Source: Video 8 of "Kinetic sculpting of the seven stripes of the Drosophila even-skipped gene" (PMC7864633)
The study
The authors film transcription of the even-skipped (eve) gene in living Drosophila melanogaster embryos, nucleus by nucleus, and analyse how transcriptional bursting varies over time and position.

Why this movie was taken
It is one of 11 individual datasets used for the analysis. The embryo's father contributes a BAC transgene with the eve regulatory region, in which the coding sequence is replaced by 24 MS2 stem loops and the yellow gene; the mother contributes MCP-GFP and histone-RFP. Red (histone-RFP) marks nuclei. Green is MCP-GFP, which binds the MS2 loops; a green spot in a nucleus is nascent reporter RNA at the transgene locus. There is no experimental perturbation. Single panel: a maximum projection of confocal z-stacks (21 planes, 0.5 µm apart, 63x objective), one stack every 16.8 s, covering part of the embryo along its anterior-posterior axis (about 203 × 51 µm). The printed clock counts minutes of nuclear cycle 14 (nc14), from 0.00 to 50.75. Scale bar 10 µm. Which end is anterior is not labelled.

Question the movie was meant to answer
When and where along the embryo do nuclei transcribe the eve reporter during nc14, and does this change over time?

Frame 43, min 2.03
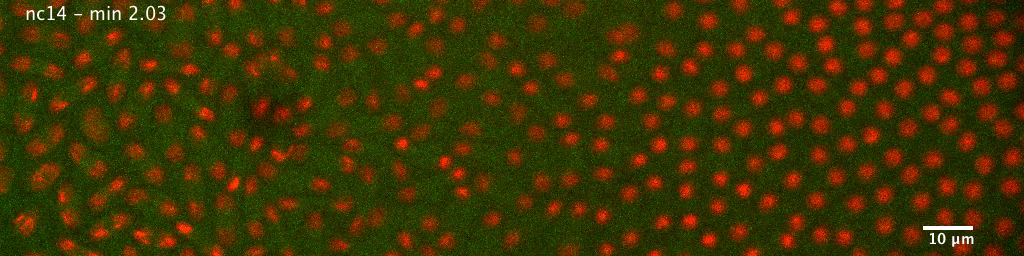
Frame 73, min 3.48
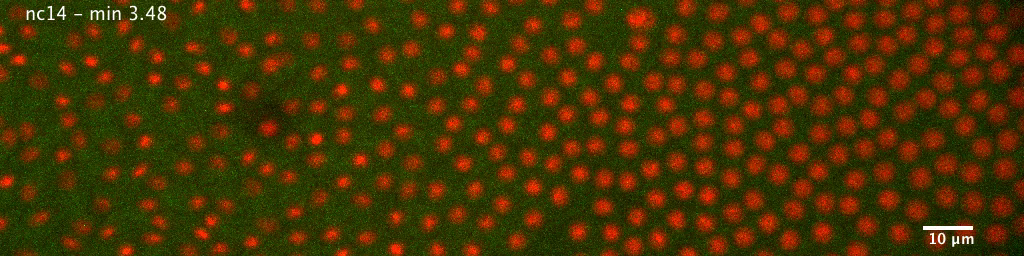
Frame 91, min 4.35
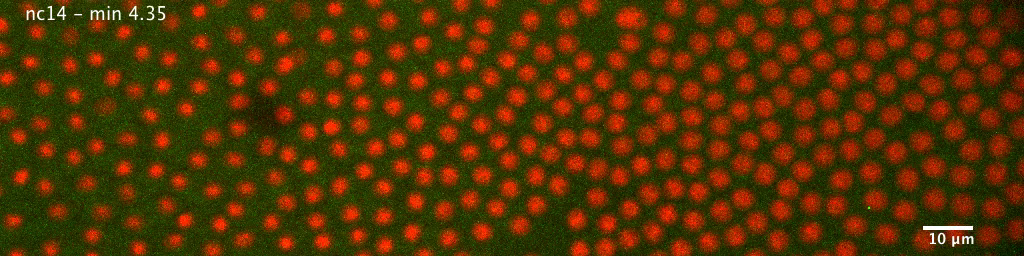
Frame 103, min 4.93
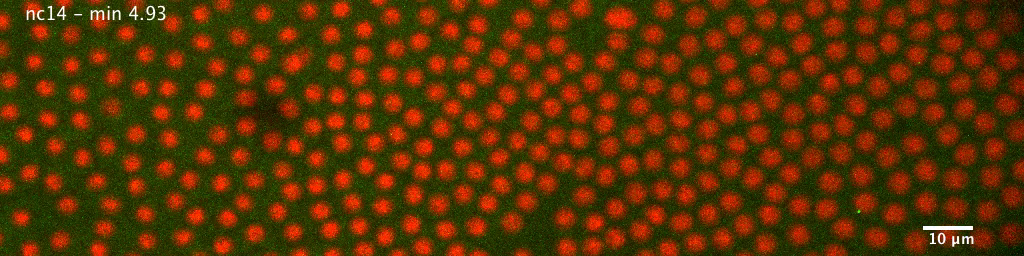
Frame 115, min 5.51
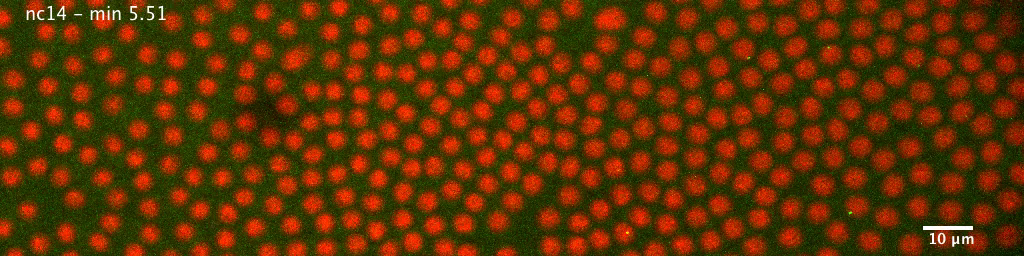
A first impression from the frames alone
An apparently failed anaphase leaves a giant nucleus that later carries two MCP-GFP spots. Seen: at about 2.0-2.9 min two histone-RFP masses stay in contact, with a bright link between them. By 3.5-4.4 they form one mass, which becomes an oversized nucleus. It shows two separate MCP-GFP spots at 15.95, 17.40 and 18.85. One spot is clear by 21.75-24.65 and none from about 26.10. Known: each normal nucleus receives one paternal transgene locus. Inference: sister chromatin sets joined by a bridge probably re-formed as one nucleus with two reporter loci. This is an accidental two-allele test of whether bursts are independent when both loci share the same nucleoplasm and repressors. Loss of one spot before the other suggests independent switching within a shared window of activity. The nucleus also stays at the surface, whereas defective nuclei are often dropped into the yolk in other embryos.

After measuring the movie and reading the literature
Neighbouring nuclei appear to merge, doubling the reporter
In one fly embryo, one of two oversized nuclei appears to form when daughters of two neighbouring dividing nuclei run together, and both oversized nuclei show two reporter spots where a normal nucleus shows one.

The giant nucleus and its two reporter spots are real in the projections, but the first reader probably misread its parentage. What cannot be settled here comes first: without z-stacks, true fusion and doubled DNA are inferred.

Near the dark patch two chromatin masses join early in nc14 and become a persistent oversized nucleus, A. Its area is 1.54-1.90 times its neighbours' until frame 871, then 1.23-1.63. Its histone-RFP sum is about double, but A is also brighter, which a maximum projection cannot separate from depth. Two spots about 1.6-3.3 um apart coexist in 16 stacks, 15.7-20.3 min; the first-starting one lasts until 25.2 min. Only one comparable pair was detected outside the two giants in 6,751 nucleus-frames.

Two mother figures lie side by side before the merger. Each separates its chromatin. The upper daughter of the lower mother meets a dim arc with a bright speck left by the upper mother, while two other bodies move away. Two mothers give three bodies, which favours collision of non-sisters. This rests on one traced nucleus, and that the arc holds a full chromosome set is inferred. Two pressed, unfused nuclei remain possible, because a lobe dims after 30 min; the body left behind nevertheless stays large.

A second giant, B, was already joined at frame 1 and also shows two spots, so 2 of 2 giants do. Its origin is unknown and it sits at the field's edge. After 17 min its spots coincide as often as chance predicts (57.3% against 57.7% of 117 stacks; r -0.06), but the null is wide and the window was chosen afterwards. Before 17 min only one spot was on. In A the correlation was +0.40, like its neighbours. Independent bursting is therefore not established.

Of four other raw movies, one (video 9) shows pairs of touching nuclei joining; the one followed stayed large and showed one spot, then none. Videos 2, 7 and 10 had no giants by the same screen.

The source text read does not mention such nuclei; several figures were not opened. Its promoter animation shows A's position as one dim cell. Non-sister collisions giving higher ploidy are known in maternal-haploid mutants, with none in 1,015 wild-type nuclei, and designed two-allele imaging exists. What is left is a modest new case of a known kind, with live reporters as markers. Raw z-stacks could decide it.

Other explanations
1. Failed anaphase with sister re-fusion (first reader), about 0.15 for A: for, the bright link and multi-lump upper mother; against, the merging parts trace to different mothers. Spot number cannot separate it from non-sister fusion; for B it is untested. 2. Two unfused nuclei pressed together or overlapping in depth, about 0.2: for, the notch from 553, the dimmer lobe at 643-691 with solidity down to 0.87, area of only 1.2-1.5x at some late frames, and A's spots lying in different parts; against, a smooth oval for many minutes and 1.5-1.67x area at 721-871 when the lobe has faded. 3. Separated sister chromatids or a neighbour's spot, about 0.05 for the 15.7-20.3 min pair: against, 1.6-3.3 um separation and 1 such detection outside A and B. 4. Noise, drift or splicing: rejected, spots persist for many stacks at up to ~38 noise units.

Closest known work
Nearest: PMC5374399 (opened). In maternal-haploid (mh) embryos, chromosomes of different mothers collide at metaphase or anaphase and give nuclei of higher ploidy; no collision joined sisters; some diploids fused to tetraploids; 0 among 1,015 wild-type nuclei in NC11-13. Same: apparent non-sister collision and an oversized nucleus kept in the blastoderm. Left as new: one traced case without an intended perturbation, with two visible reporter spots. PMC9311490 (opened): designed two-allele MS2/PP7 imaging in diploid nuclei, where each allele made ~25% less RNA than a hemizygous one; our case differs in enhancer and in being accidental. PMC13197460 (opened by keyword): heat-induced mitotic failures; the passages returned did not describe non-sister fusion. Other hits were seen only as openings.

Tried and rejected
Splitting B into fixed halves gave r=-0.30, which looked like mutual suppression; linking spots by position gave -0.06 after 17 min, so much of it came from assignment or window. An earlier wording that both copies fire separately is withdrawn: A's r of +0.40 and B's wide null do not support it. Spot brightness when on (B 26.4 and 21.1 against 29.9 for neighbours; A 25.0 and 27.2 against 26.7) was not used to claim equal or reduced output, because the display is clipped, B is at the edge and neighbour windows may catch other spots. Neighbour correlations in a check used overlapping windows and were redone with pairs >22 px apart. A's signal at 36-39 min was set aside as probably a neighbour's. The flagged giant at the upper left of video 9 was overlay text over normal nuclei.

